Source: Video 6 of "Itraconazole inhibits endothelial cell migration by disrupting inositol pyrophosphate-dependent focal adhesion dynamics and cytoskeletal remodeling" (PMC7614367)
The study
The authors ask how the antifungal drug itraconazole, which is being repurposed as an anti-angiogenic agent, acts on cultured cells. They examine the actin cytoskeleton, focal adhesions and cell movement, and test whether the enzyme IP6K1 (inositol hexakisphosphate kinase 1) is involved, using human endothelial cells and mouse embryonic fibroblasts (MEFs).

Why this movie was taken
It is one of a set of four comparing wild-type and IP6K1 knockout MEFs, each given itraconazole or the solvent DMSO. This one shows wild-type MEFs treated with itraconazole (3 µM, 24 h). The cells express LifeAct-mScarlet, which labels actin filaments (F-actin), shown in red. Single panel, live confocal imaging. The methods state one picture per minute for 30 min, but the file holds about 94 distinct frames, so the exact interval is unsure. No clock or scale bar is visible in the first and last frames.

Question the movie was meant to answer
How do actin filaments behave over time in wild-type fibroblasts treated with itraconazole?

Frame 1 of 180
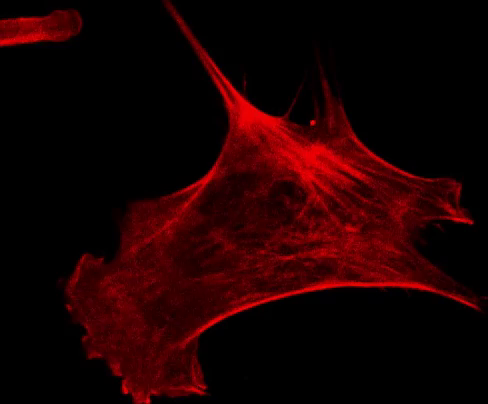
Fibroblasts crawl by balancing two actin systems. Branched filaments, usually built by Arp2/3, push the membrane outward in thin lamellipodia, while bundled filaments pulled by myosin II form stress fibres that haul on focal adhesions. LifeAct-mScarlet reports only the F-actin, so myosin and adhesions must be inferred here. This wild-type MEF still has IP6K1, and it was given itraconazole for 24 h. The movie therefore probes how actin turns over in an already treated cell, not its first response to the drug, and a drug effect can only be judged against the DMSO and knockout movies.

The cell is spread, anchored at several corners and polarised. One end fans into a broad lamella with weak, diffuse F-actin and a ragged rim of small bright folds, probably ruffles or short protrusions. The sides between anchored corners curve inward along thick peripheral bundles, the shape expected when contractile cables pull against fixed adhesions. Bundles converge on dense foci near the opposite side and run into a long, thin tail-like process, with finer strands nearby that may be retraction fibres. The cell centre holds only a sparse, fine mesh. Stress fibres thus persist under itraconazole but are unevenly distributed; whether the ragged lamella is advancing or withdrawing, later frames must show.

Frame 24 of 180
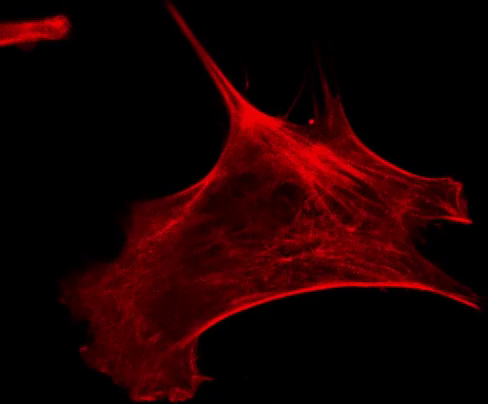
The cell is remodelling its actin mainly in the broad lamella, while its contractile frame holds. The bright folds along the outer rim fade early, whereas those at the lower end stay bright. The fading outer margin creeps out slightly as it becomes diffuse, while the upper corner and the flank beside the thick lower bundle draw back, the flank leaving a short spike. The earlier question of advance or withdrawal thus has a mixed answer, with no sustained forward push. Behind the rim, F-actin gathers into a patchy band and then short curved strands. Probably edge filaments are disassembling or flowing rearward and being bundled into arcs by myosin II, although a thin edge lifting out of the confocal plane could also look dimmer.

The peripheral cables, dense foci and tail barely move, so their adhesions probably still bear tension. The fine central mesh rearranges modestly. A neighbouring cell's process starts with a rounded, dim tip, which draws in over about 3 min while its F-actin concentrates, as a retracting bleb would; a faint new bulge then appears on its side.

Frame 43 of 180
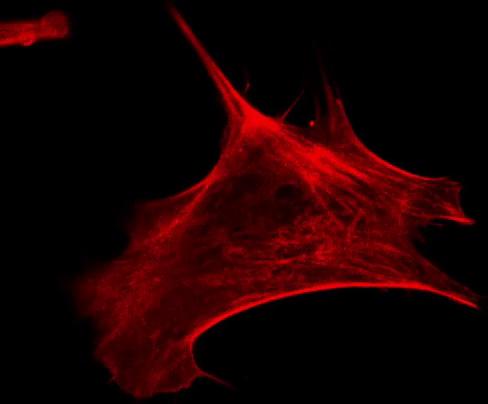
The lamella is now contracting slowly at its outer and lower margins, as its edge actin simplifies. The lower lobe narrows, and the bright folds still on its rim in the last note flatten into a thin, smooth edge, so ruffling has probably given way to cortical tension. The flank beside the thick bundle becomes a smooth concave arc. Its spike lengthens outward over about 4 min although its base hardly moves, so my earlier reading of something left by retraction looks incomplete; filopodium-like growth is also possible.

In the cell centre, the fine mesh reorganises from short strands into curled loops, while the cables and dense foci hold, so turnover is fastest where actin is least bundled. The tail keeps its position, but F-actin signal at its far outer end begins to fade; that end may be losing filaments or lifting out of the confocal plane.

The neighbour's process appears to bleb: the faint side bulge gains an F-actin rim and shrinks within about 3 min, then a rounder, dimmer bulge appears at the tip. In other cells, pressure inflates such blebs before a rebuilt actomyosin cortex retracts them.

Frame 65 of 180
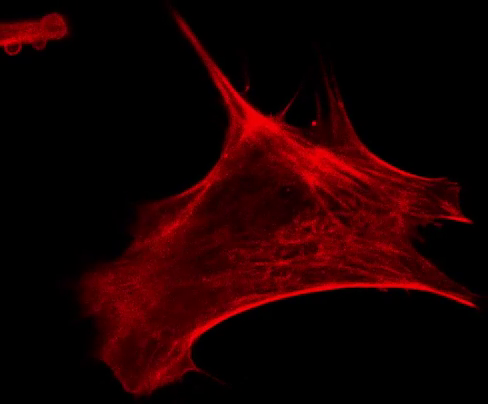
The lamella's lower lobe keeps contracting as F-actin condenses inside it. Its lower margin draws in between the spike and the lobe's tip, straightening into a sharper point, while strands brighten behind this edge and near the end of the thick cable. Myosin II is probably gathering loose lamellar filaments into bundles as protrusion fails to replace lost area. The spike stops growing: its base moves inward with the margin and its shaft dims, but its far tip stays almost where it was. A tip left in place while the cell edge withdraws fits a thread still attached to the substrate, like a retraction fibre, after the earlier phase of growth.

In the cell centre, the curled loops break up into a lower mesh with short strands aligned along the cell, while a dark, F-actin-poor gap above them closes to a speck. That gap could be a shrinking vacuole or a shift in focal plane. The main cables and dense foci still hold, while the tail's outer end continues to fade.

The neighbour's blebbing is now clearer: its tip bulge acquires a distinct F-actin rim, and two small side blebs emerge late, the first seen while still faint and rimmed about a minute later. Cortex is thus assembling around them, but marked retraction has not yet followed.

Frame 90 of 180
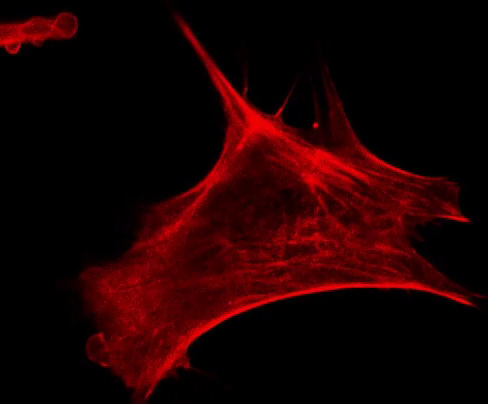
The lamella's lower lobe is converting its loose actin into a contractile edge. The thick lower cable, which used to end beside the spike, now continues as a bright bundle to the lobe's tip, while the margin between spike and tip draws in. Myosin II probably aligned and merged the strands seen condensing there earlier, so tension may now reach the tip. The spike fades to a ragged stub with a faint thread beyond it, as expected if a retraction fibre stays stuck to the substrate. F-actin also builds up across the lamella behind the lobe.

Soon after this bundle starts to brighten, the lobe's opposite margin puts out a bleb-like bulge. It first appears as an F-actin-rich crescent, then rounds up, enlarges and persists for about 2 min with a thinner rim. With about a minute between images, an actin-free first stage would be missed, and a small ruffle could also look like the crescent. Local contraction may have raised pressure against a weak cortex, but the order alone does not prove it.

The neighbour's blebs turn over: a new one balloons at its tip and gains a rim, while the side blebs flatten, giving the retraction that was missing before. The central mesh resolves into longer strands along the cell, with a few crossing them; the old cables and dense foci hold, though the tail's outer end dims further.

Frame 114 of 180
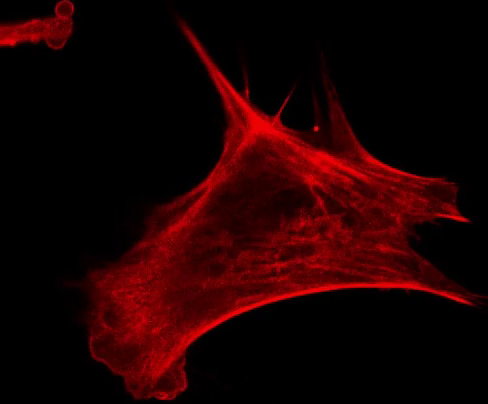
The lamella's lower lobe has switched from tightening to blebbing. Its pointed tip, where the lower bundle ended, draws back and blunts early in the interval, replaced by small bumps. Larger, dim lobes then expand within one or two minutes around the tip and over the base of the spike, while the bundle's end splays into short parallel strands. Any tension that had reached the tip was therefore not held there for long; probably a tip adhesion slipped or the bundle's end came loose, though adhesions are unlabelled.

The bulge on the opposite margin does not retract. It widens along the edge into a scalloped front with a thin F-actin rim, as patchy F-actin condenses behind it. A thin-rimmed round start suits pressure-driven expansion, but the widening takes minutes, whereas typical blebs expand in about 10–30 s and retract in 1–2 min (PMC4632591). Broad lamellipodial spreading along the edge is therefore an equally good reading.

The neighbour adds one bleb below its tip and later another above as the original shrinks. Curled loops return to the central mesh, and the inner dense focus dims moderately. The peripheral cables hold and the tail's base stays bright, but the bright part of the tail now ends closer to the cell, with only a faint haze beyond.

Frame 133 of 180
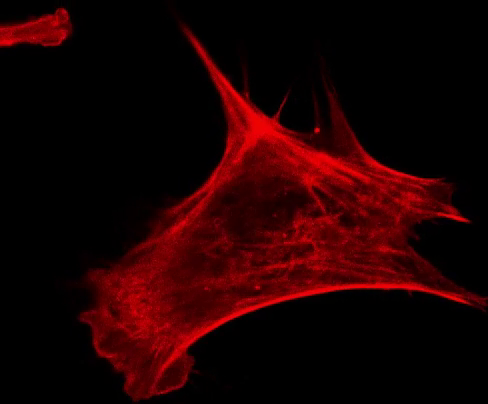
The lamella's lower lobe is moving from bleb expansion to cortex rebuilding. The small bumps at its tip merge early into one broad lobe that swells toward the old spike, gains a continuous F-actin rim, then stops growing and turns angular, with faint fibres beside it. Meanwhile the splayed strands of the lower bundle extend toward a newly pointed tip, so tension is probably being re-established there. The scalloped opposite front draws in along its lower part, while a small pointed protrusion grows just above. That front is therefore now partly retracting, which could follow if its cortex has recruited myosin II.

The neighbour shows a similar sequence: its lower bleb flattens first, then the upper one shrinks late.

In the cell centre, a forked strand from the upper bundles narrows into a single straight link to the mesh, which suggests tension. Bright F-actin puncta come and go, possibly actin on vesicles. The inner dense focus barely recovers and stays dimmer than at the start, while the outer focus, where the bundles run into the tail, brightens by about a quarter. Bundled actin is probably gathering at the tail's base, even as the tail's outer end keeps fading; a tilt in focus could contribute to both. The peripheral cables hold.

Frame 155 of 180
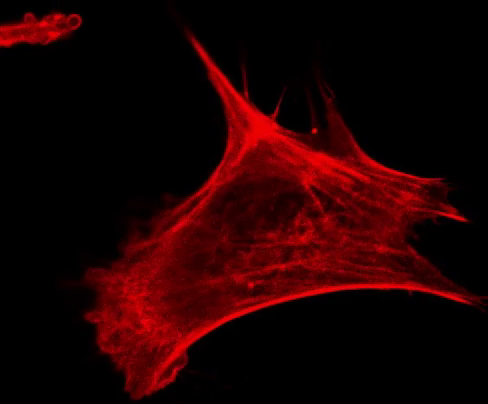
The lamella's lower lobe is nearing the end of a slow bleb cycle while a new round of protrusion starts elsewhere. The rimmed bleb beside the lower bundle shrinks steadily to a small crumpled remnant with its F-actin rim still present. A rimmed protrusion drawn in like this is what myosin II pulling on a rebuilt cortex would produce, and it supports the pressure-driven reading. But about 8 min from first swelling to remnant is much longer than the 1–2 min retraction of typical blebs (PMC4632591), so this cortex may contract weakly or the bulge may be partly attached. The scalloped opposite front also draws in, its small pointed protrusion blunts to a knob, and F-actin becomes denser and patchier behind it.

As the bleb shrinks, dim, irregular lobes spread along the lamella's upper flank, outside the bundled edge. They are probably blebs or ruffles with little F-actin yet, partly above the focal plane. Bleb retraction may have shifted pressure there, though timing alone cannot show it.

The neighbour's tip blebs again: a small bump forms on its side, then a round, rimmed bleb beyond its tip. In the main cell, the central mesh reshuffles into loops, and a compact F-actin punctum between mesh and lower cable brightens and stays in place. The peripheral cables hold and the outer dense focus remains bright, while the tail's outer end fades further.

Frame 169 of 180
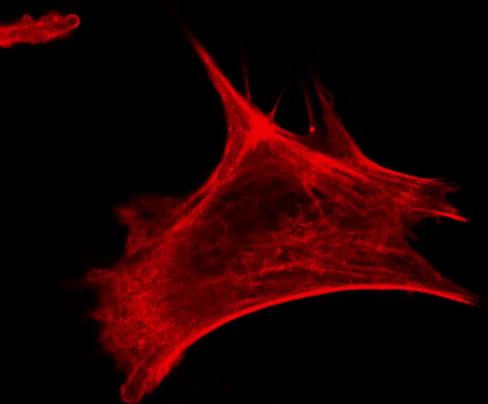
The lamella is turning its upper-flank protrusion into an actin-filled sheet while the lower lobe finishes one bleb cycle and begins another bulge. The dim lobes outside the bundled edge first merge and spread outward, then gain F-actin at an outer corner and along one side, leaving a broad, angular sheet. Without a round, evenly rimmed outline, this now looks more like a ruffle or lamellipodium, probably built by branched actin, than the bleb I also considered; part of the brightening could come from the sheet settling into focus.

The crumpled bleb remnant beside the lower bundle is drawn into the edge early, completing its retraction. The lobe's tip then narrows and lengthens, and late on it ends in a rounded bulge already rimmed with F-actin, probably a new bleb as contraction squeezes the lobe.

In the cell centre, a small F-actin ring near the upper bundles appears and is lost, perhaps actin around a vesicle, and the punctum above the lower cable persists in place but dims at the end. The neighbour's tip bleb keeps its rim. The peripheral cables hold, whereas the inner dense focus dims modestly and the bright part of the tail ends still closer to the cell body.

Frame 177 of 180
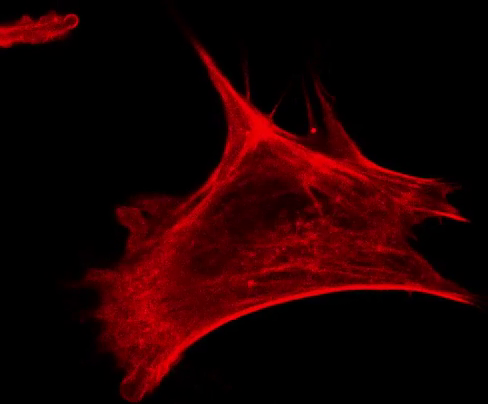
The upper-flank protrusion is folding or firming its edge rather than advancing. Its outer corner changes from a diffuse patch to a crisp flap outlined by F-actin, and the dark gap between flap and cell edge sharpens, while its reach barely changes. This fits a ruffle whose actin is being reorganised, although a flap settling into focus could also sharpen. At the lower tip, the rimmed bulge becomes slightly rounder and its rim looks fainter, so it is probably still under pressure and has not begun to retract.

The central mesh shifts locally, and the compact F-actin punctum between it and the lower cable brightens again in the same place after its brief dimming. A spot that keeps its position for several minutes fits an anchored structure, such as an adhesion or podosome-like cluster, at least as well as a moving vesicle. The neighbour's rimmed bleb draws back very slightly. The peripheral cables hold over this last step of about a minute. The treated cell thus ends with lively edge actin around persistent cables, but with a smaller lamella and a tail whose outer part has faded; whether itraconazole causes this needs many cells under both DMSO and drug.

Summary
A fibroblast holds its shape when actomyosin cables pull against adhesions, while looser actin drives its edge. Only F-actin is labelled, so myosin and adhesions are inferred. The file holds 30 distinct images, each shown for six frames, which fits one per minute for 30 min. At frame 1 the cell has thick peripheral cables and a ragged lamella. By frame 43 the rim folds have flattened and the lower lobe is contracting. By frame 90 the lower cable reaches the lobe's tip and a bleb-like bulge has formed on the opposite margin. By frame 114 the tip has blunted and blebbed; that bleb is rimmed and no longer growing by 133, and a remnant by 155. By frames 169–177 an F-actin sheet lies on the upper flank and a new rimmed bulge caps the tip. Over the movie the lamella loses about a fifth of its area and the whole cell about 9%, while lamellar F-actin signal per area rises by about half. The peripheral cables persist, but the tail's outer third fades, the inner focus dims, the outer focus brightens after frame 115, and the far corner frays. The cell remodels and withdraws its lamella; it does not migrate.

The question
In this treated wild-type cell, F-actin behaves in two ways. Thick cables persist, and the lower one extends (frames 1, 90, 177), whereas lamellar and central actin rearranges continually. The edge moves from folds to a smooth margin (1, 43), then blebs with F-actin rims that later retract (103–157), then forms an upper-flank sheet (163–177). Stress fibres and dynamic edge actin thus coexist with the drug, but sustained advance is absent. In the companion movies, the wild-type DMSO cell keeps parallel stress fibres and spiky protrusions, and neither it nor the knockout cells show the repeated rounded blebs seen here. With one or two cells per condition this is a lead, not a drug or IP6K1 effect.

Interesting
First, both cells bleb repeatedly, and the main cell's lobe blebs after its lower bundle strengthens (frames 73–157). Typical blebs expand in 10–30 s and retract in 1–2 min (PMC4632591), but the lobe's bleb takes about 8–9 min, so cortical contraction may be weak, or some bulges may be ruffles. Itraconazole blocks NPC1-mediated cholesterol transport (PMC6952396), so altered membrane cholesterol is one possible cause; light damage and ordinary variation between cells are others. Image myosin II and a membrane marker every few seconds, add blebbistatin, restore cholesterol, and vary laser dose with DMSO controls.

Second, the tail's outer end fades steadily inward from about frame 25 while its base and the outer focus stay bright or brighten. The tail may be losing F-actin as it starts to release, or lifting out of focus. I am sure of the fading, not the cause. Use z-stacks with a membrane marker, paxillin and myosin labels. The inner focus also loses its radiating shape and dims by about a third, with little recovery.

Third, a compact F-actin punctum between mesh and lower cable keeps its place from about frame 139 to 177, dimming briefly at 169. Several minutes without movement suits an adhesion or podosome-like structure, but a tethered endosome remains possible. Co-image Rab5, LAMP1, cortactin and paxillin, with Arp2/3 inhibition.

